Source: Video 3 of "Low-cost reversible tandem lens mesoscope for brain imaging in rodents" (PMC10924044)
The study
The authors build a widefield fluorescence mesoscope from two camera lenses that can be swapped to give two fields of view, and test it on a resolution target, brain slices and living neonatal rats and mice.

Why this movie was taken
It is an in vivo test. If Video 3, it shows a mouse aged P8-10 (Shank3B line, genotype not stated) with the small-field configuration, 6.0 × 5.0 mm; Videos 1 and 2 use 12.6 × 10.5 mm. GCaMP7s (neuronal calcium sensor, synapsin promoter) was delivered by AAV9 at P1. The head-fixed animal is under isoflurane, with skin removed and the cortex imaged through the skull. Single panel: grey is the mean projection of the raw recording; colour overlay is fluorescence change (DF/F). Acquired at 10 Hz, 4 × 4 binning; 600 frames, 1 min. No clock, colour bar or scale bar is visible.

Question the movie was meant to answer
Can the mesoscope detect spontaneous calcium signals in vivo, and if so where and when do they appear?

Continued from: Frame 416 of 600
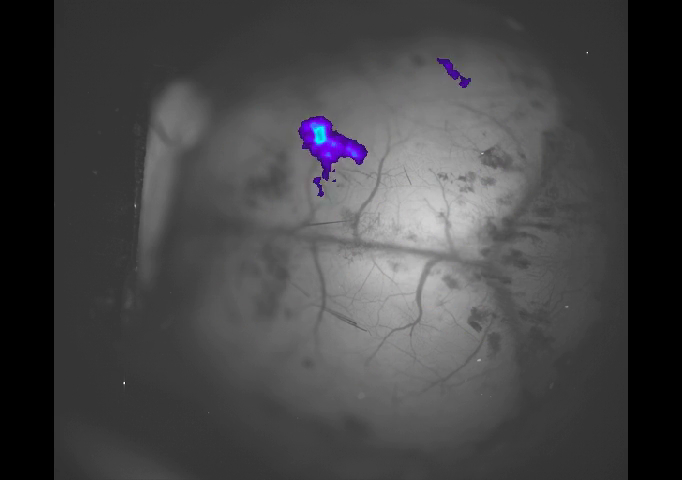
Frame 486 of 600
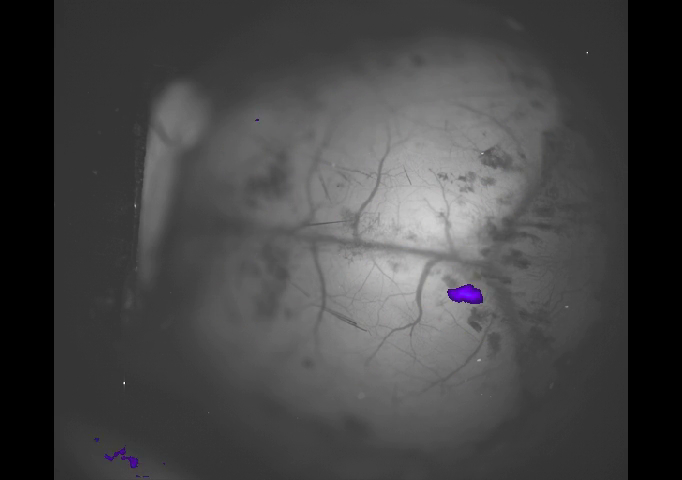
The cortex passes activity between hemispheres at the midline, then winds down to near-silence. The anterolateral population keeps firing for about a second and is joined by a lateral neighbour before both fade, while a posteromedial patch bursts opposite. As that patch fades, a strip beside the sinus about 1.5 mm farther anterior takes over in the same hemisphere. Within 0.2 s a small group across the sinus, slightly more anterior, begins firing; it grows into a compact, strong medial burst as the strip dies away. Activity has thus crossed the midline between near-mirror sites, favouring local callosal recruitment, with shared input still possible.

Over the next second the burst's active core shifts posteriorly and somewhat laterally by more than 1 mm, and a more lateral lobe joins it, suggesting a travelling, recruiting burst. Two weaker patches then answer across the sinus, roughly opposite the earlier medial burst and the new lobe.

A far-lateral burst follows as this ends. Then a lateral population and a small posterior group ignite within 0.2 s of each other, about 3 mm apart; such timing hints at common input. Both fade within about a second. Finally the opposite posteromedial site fires weakly again, about 6 s after its previous activity. Specks now appear outside the cortex too, so the faintest frontal spots may be noise.

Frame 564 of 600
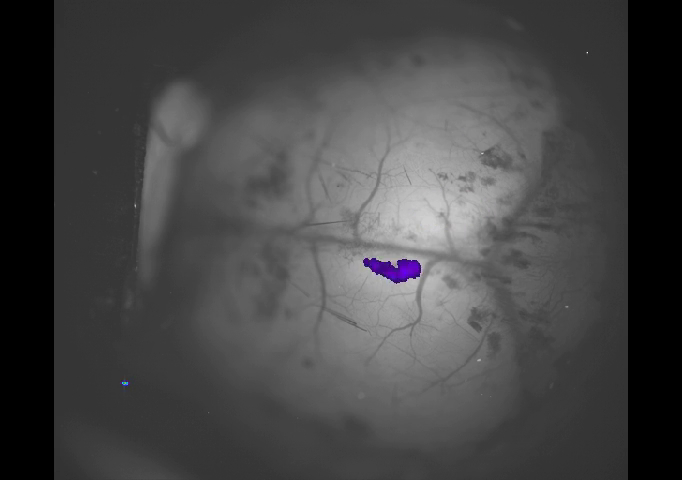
The cortex is now in its quietest stretch. The opposite posteromedial group falls silent within a second, with no wider recruitment, so its activity stayed local. Apart from isolated specks, no site is detectably active for about 3.5 s, the longest pause of the recording so far.

Medial-posterior neurons in the first hemisphere then ignite within 0.2 s and burst strongly. Two cores share one territory set back from the sinus, as expected if local recurrent excitation amplified a thalamic or retinal input; the mirror site stays silent. The burst contracts in place onto its posterior part and ends after about 1.4 s, and silence returns for more than a second and a half.

A weak strip beside the sinus is now active opposite, anterior to both the earlier posteromedial site and the mirror of the burst. The offset, the silence between them and the lag of about 3 s from the burst's onset make callosal recruitment very unlikely and a separate local burst likelier.

The sparse firing follows the most active period of the minute, so network-wide depression is plausible; isoflurane suppression or a lull in thalamic or retinal input would look the same.

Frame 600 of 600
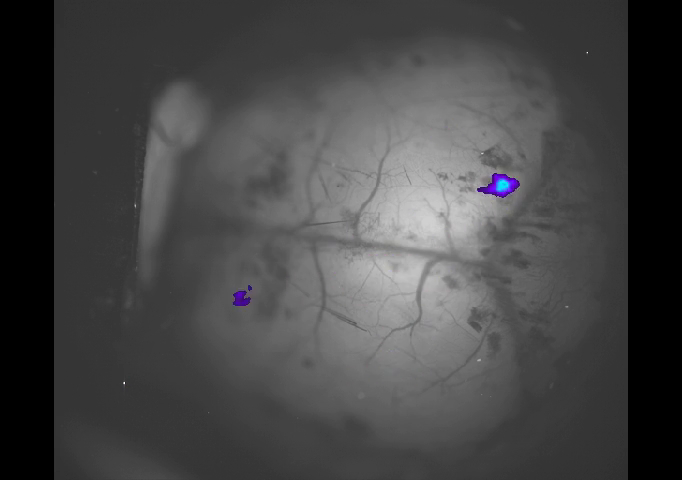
The cortex ends the minute with a two-sided volley. The weak strip beside the sinus proves to be the onset of a strong medial burst: within 0.6 s its neurons recruit a large territory, and about 0.4 s after onset a smaller patch begins firing across the sinus. That patch is weaker and drops out first, as expected of a callosal follower, though shared input fits too. The gap near the burst's posterior end follows a vein, so absorbing blood may split one population there.

The burst fades to a remnant over about 1.2 s, then refires over a similar territory but less intensely, suggesting rapid rekindling. Only small spots answer across the sinus, so coupling there varies. A posterior group in the first hemisphere and a lateral group in the bursting one ignite within about 0.2 s of the refiring, so shared subcortical drive is possible. The medial activity then extends laterally, bridges to the lateral group and fades into it over about 0.5 s, which looks like spread through horizontal connections. The lateral group follows it into silence. The posterior group is still active at the end, alongside a weak frontal patch opposite. Spontaneous activity is therefore detectable, recurrent and mostly local, with variable bilateral coupling.

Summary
Neurons in the neonatal cortex fire in spontaneous population bursts, and GCaMP7s reports the calcium that enters as they do. Local recurrent excitation probably amplifies retinal or thalamic input; synaptic depression, potassium currents or withdrawal of input could end each burst. A posterior band ignites at 3.2 s, holds until about 5.2 s and breaks up by 5.4 s. A paired wave then crosses the opposite hemisphere (7-9 s), followed by an intense posterolateral burst (14.8 s), a ring around a silent core (18.0 s) and a lateral population that fires twice (about 20-22 s). Medial and posterolateral bursts recur at 27.6 and 33.8 s, with a strong mirrored medial pair near 32 s.

The largest event begins near 38 s. Posterior cortex intensifies at 39.0 s, peaks about 39.3 s, recruits lateral and medial neighbours by 40.0 s and is silent by 41.6 s, while frontal groups fire on both sides. Further local bursts run to about 47 s, including a handover across the midline near 43 s. About 3.5 s of near-silence follows, then a one-sided burst at 53.1 s, a two-sided medial volley from 56.4 s and a posterior group still active at 60.0 s.

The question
The movie answers it largely. It clearly shows detectable, localised, recurring calcium signals through the skull: frames 52, 222, 390, 402 and 600 show different populations active against quiet surroundings. One hemisphere carries about three times the active area of the other, mostly in posterior, lateral and medial cortex; frontal activity is weaker. Most bursts last roughly 0.5-2 s, sometimes separated by complete silence.

"Spontaneous" rests on the preparation, since no stimulus record is shown. Amplitudes lack a scale, thresholding hides weak signals, and hemodynamics or movement could contribute to faint frontal activity. Area names are my inference from position. Distances assume the wide 12.6 mm field, the only one that gives a plausible size for the cortex in view. One animal under isoflurane cannot establish typical rates.

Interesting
1. Silent cores are specific to an event, not fixed. The ring's core at 18.0 s is fully active in the event at 39-40 s and took part in the opening band; the core at 39.0 s lies about 1.6 mm away and produced the intense bursts at 14.8 and 33.8 s. Poor sensor expression is therefore excluded with high confidence. Separate inputs or surround inhibition could leave a site out; refractoriness is unlikely for the ring, whose core had been quiet for about 13 s. Confidence in any one mechanism is low. Sensory mapping and longer recordings with inhibition blocked locally would test this.

2. Coupling across the midline is area-specific. Near the midline, mirrored sites are active together about twice as often as when one hemisphere is shifted in time, and frontal and parasagittal sites also exceed chance, whereas posterolateral cortex does not. Medial pairs recur, and the weaker side often starts 0.3-0.6 s late. In adult mice, bilateral fluctuations are likewise strongest near the midline and weak in monocular visual cortex [PMC6510533]. Confidence is moderate for the pattern, since it rests on few events, and low for callosal transmission, because shared input fits too. Silencing callosal axons or one hemisphere could separate these.

3. Some populations refire within about a second, as laterally near 20-22 s, anterolaterally near 41 s and medially near 58 s. Local networks may rekindle, or thalamic input may arrive in pairs. Confidence is moderate that firing repeats, low on cause. Paired thalamic and cortical electrode recordings, with thalamic silencing and a hemodynamic control, would test it.

